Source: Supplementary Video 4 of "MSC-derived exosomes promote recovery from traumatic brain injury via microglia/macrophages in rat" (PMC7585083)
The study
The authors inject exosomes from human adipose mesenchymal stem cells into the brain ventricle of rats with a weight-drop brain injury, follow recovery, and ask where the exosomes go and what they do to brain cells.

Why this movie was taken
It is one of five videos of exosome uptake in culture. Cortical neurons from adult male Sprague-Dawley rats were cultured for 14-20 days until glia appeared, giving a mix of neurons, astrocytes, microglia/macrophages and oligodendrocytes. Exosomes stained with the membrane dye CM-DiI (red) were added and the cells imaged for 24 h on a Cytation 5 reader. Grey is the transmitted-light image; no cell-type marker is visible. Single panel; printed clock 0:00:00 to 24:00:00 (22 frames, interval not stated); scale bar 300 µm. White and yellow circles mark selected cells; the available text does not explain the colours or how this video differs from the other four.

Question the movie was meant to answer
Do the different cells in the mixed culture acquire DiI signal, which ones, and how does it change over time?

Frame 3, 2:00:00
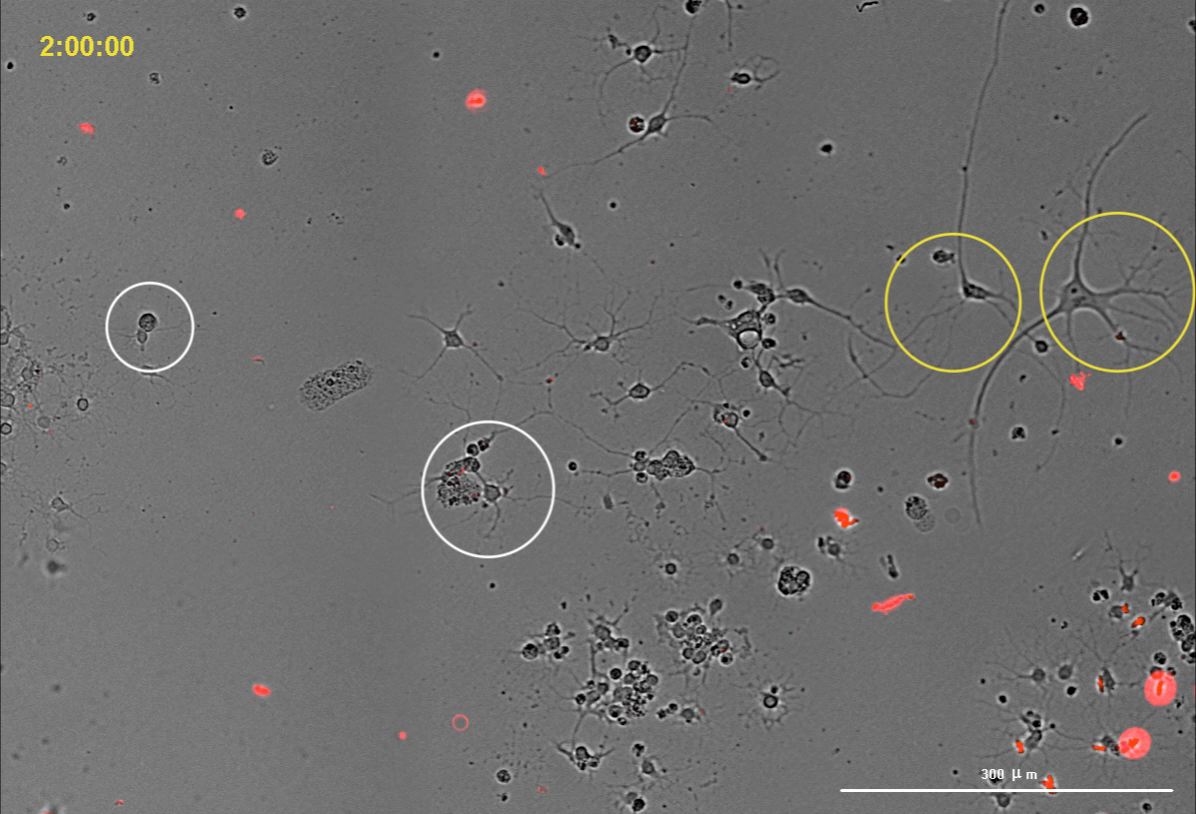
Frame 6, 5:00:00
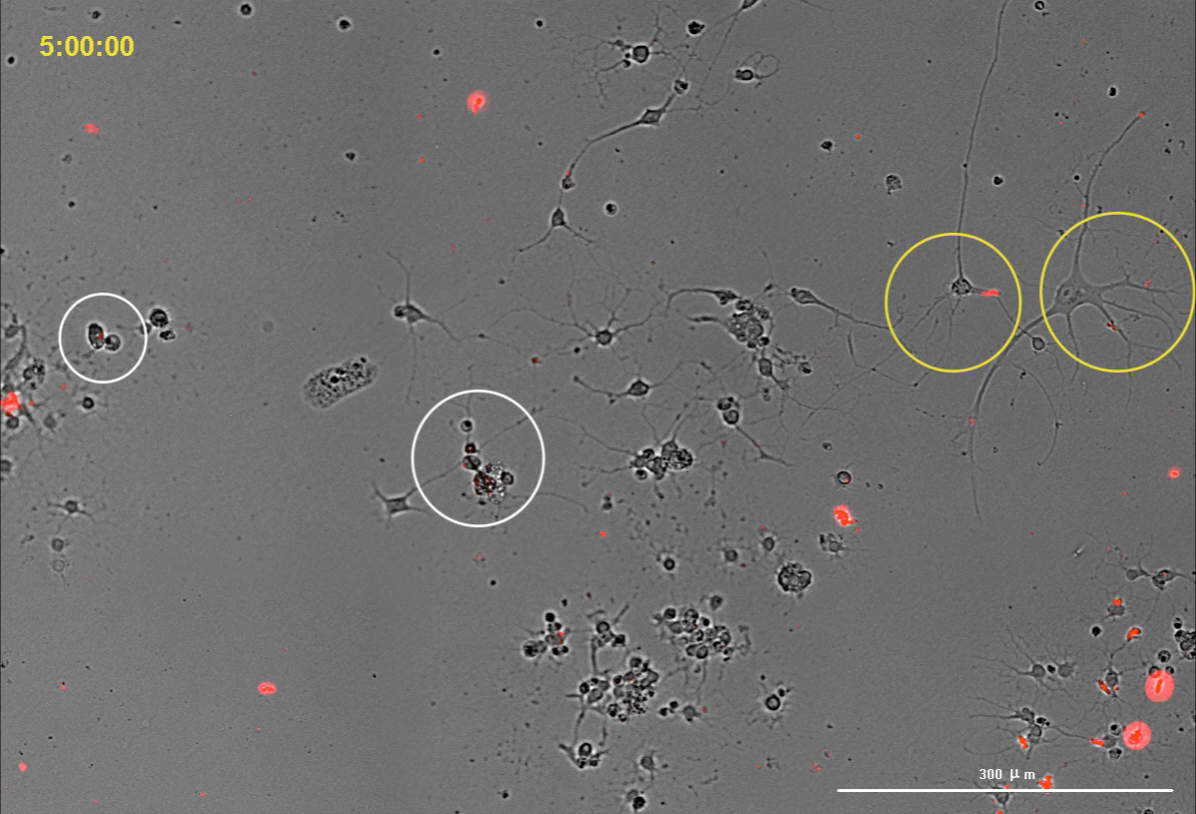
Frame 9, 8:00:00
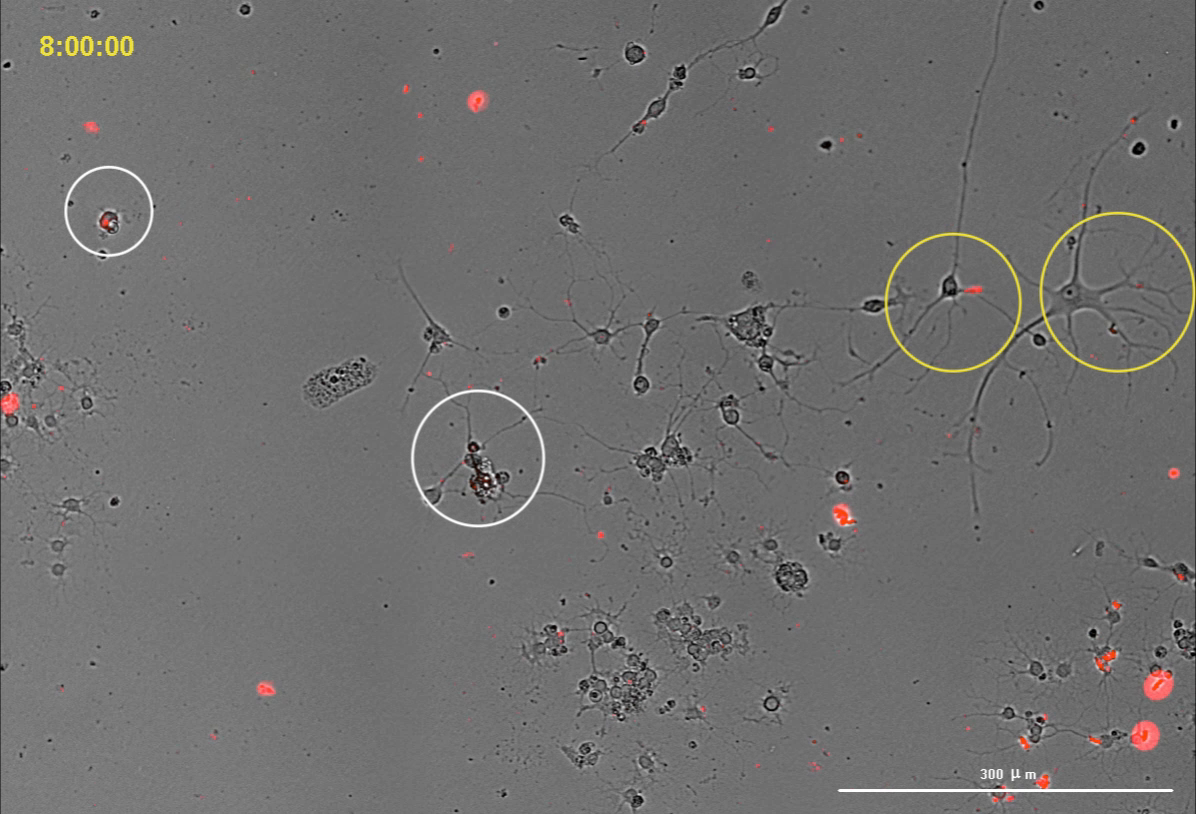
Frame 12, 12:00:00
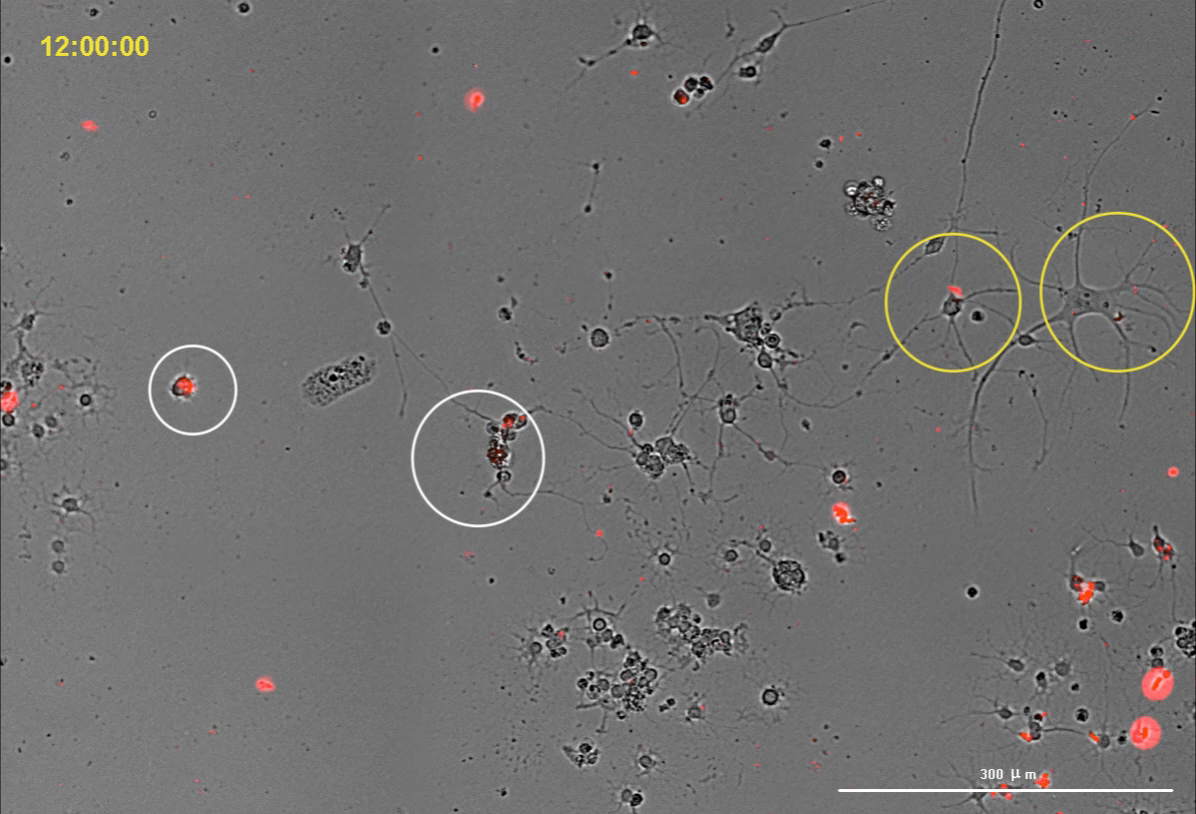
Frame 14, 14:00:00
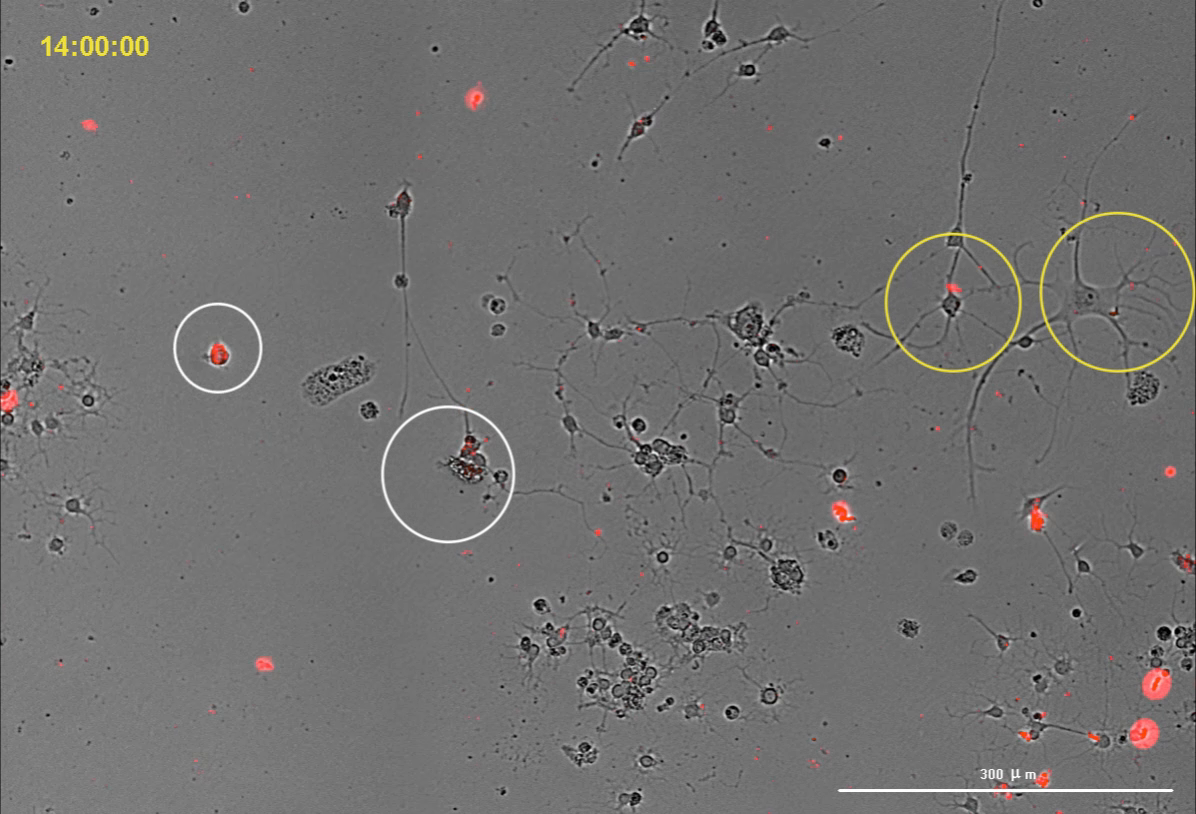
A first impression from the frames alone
One cell appears to sweep up deposits that several neighbours were holding. Seen: at 5-7 h separate compact CM-DiI deposits sit on or beside two or more branched cells. At 8 h they lie closer together. By 10 h one cell carries a single large elongated deposit, and the upper branched cell no longer shows its own. A less labelled branched cell remains beside it, and by 11 h the loaded cell is crawling away. Inference: a phagocyte took over cargo already bound to its neighbours, so label would be redistributed between cells as well as taken from the medium. This would explain why a few cells end up with most of the dye. Surface-bound aggregates wiped off by a passing cell would look the same, and 9 h is missing from the printed clock.

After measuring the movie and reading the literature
One cell seems to take a neighbour's dye
In one mixed brain-cell culture, a crawling cell reeled in a loose red dye clump, then met a neighbour that had held its own clump for hours, and left with one large clump while the neighbour stayed behind clean.

First, what is missing. The 9 h frame, when the key deposit moved, is not in the movie; the display is near clipping; there is no depth and no cell marker. The test the first reader proposed, whether the large deposit equals the sum of the smaller ones, came out inconclusive. The event was seen once here.

What is seen is clear. A branched cell at lower right holds a red deposit (A) from 1 to 8 h. A second cell below it carries its own deposit (C) by 2 h. A free deposit (B) then travels about 30 um along a visible process to that second cell between 5 and 8 h and merges with C. At 10 h A's site is empty and one large deposit lies against the upper cell; at 11-12 h two cell bodies flank it; by 13 h they part, one loaded and one clean, and the clean one remains so. The correction to the first reader is that one neighbour, not several, lost a deposit.

Counts favour a real event but not a general rule. Of 13 real deposits already long-lived at 7 h, 11 are still detected in place at the end; the two lost are A and C, both in this event. But the two other clear soma-side deposits were never taken. Of four other movies, only Video 2 showed a hand-over, once.

Signal goes partly against the simple reading. Separate deposits total 28-34k at 1-7 h, 41k at 8 h, then 51k at 10 h. B and C alone rose 1.2-1.5 times on merging, before A was involved, so the 10 h total can be matched without proving that A is inside. Merges in Video 2 also read 1.07-1.41 times too high. New dye cannot be excluded. Drift and focus do not explain the change.

The best reading is that a motile cell gathered loose and neighbour-held clumps and carried them off. Whether it engulfed them or they stuck to it, and whether it is a microglial cell, is untested; so is any share in the uneven labelling.

The paper plots total dye per cell type and shows fixed staining; supplementary gating and dissociated-cell images and the passages read do not mention deposits changing owner. The nearest opened work shows microglia clearing protein deposits from touching astrocytes. What is left as new is a different cargo and the gathering pattern: a new case of a known kind, with a caution for uptake measurements.

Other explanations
1. Passive wiping or sticking of surface aggregates, no phagocytosis: about 0.25, not distinguishable here.
2. A lost at 9 h and the extra dye from elsewhere: about 0.15. For: signal excess, and B+C inflation means A is not required. Against: A stable 7 h, no free deposit seen nearby at 10 h, 11 of 13 real deposits never lost.
3. Swapped identities: about 0.12. Somata touch at 10-12 h and the tracks rest on continuity; if swapped, the upper cell kept A and took B and C, still a cell-to-cell transfer.
4. New aggregate landing as sole source: about 0.1. A contribution is not excluded. Merges in Video 2 read 1.07-1.41 times the earlier sum, so some excess is display effect.
5. Internalised cargo passed through contacts or nanotubes: about 0.05; none resolved.
6. Image artefact or splice: under 0.03.
Rivals 1, 3 and 5 overlap with the relocation reading, so these do not add to one.

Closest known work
Nearest: PMC8173980 (opened): time-lapse of astrocyte-microglia co-culture; microglia attached to an astrocyte attract and clear its alpha-synuclein deposits and ingest deposits it secretes. Same: contact, then a neighbour loses its deposit. Differs: fibrils inside identified astrocytes; here CM-DiI exosome preparation, cells unidentified, location in or on the cell unknown, taker crawls off. What is left as new is only the cargo and the gathering of free plus neighbour-held clumps.
PMC8527836 (opened): microglia pass alpha-synuclein to naive neighbours by membrane connections; here load is concentrated, not shared.
PMC5699187 (opened): lipophilic dye with protein transfers fluorescence and confounds uptake studies; relevant to what the clumps are.
Abstract only: PMC13121836, neuron-to-microglia alpha-synuclein by nanotubes; PMC7190671, exosome reporter in migrating cells; PMC10100391, DiI aggregation during vesicle labelling.

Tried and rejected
Sum test: not discriminating. 'Several neighbours': rejected; one neighbour's, one free, one already its own. Drift or focus: rejected. First automatic list of vanishing deposits: mostly tracking breaks, used only to find examples; replaced by the base rate in a check. Two circled touching cells in Video 2: both already red, no transfer claimed.

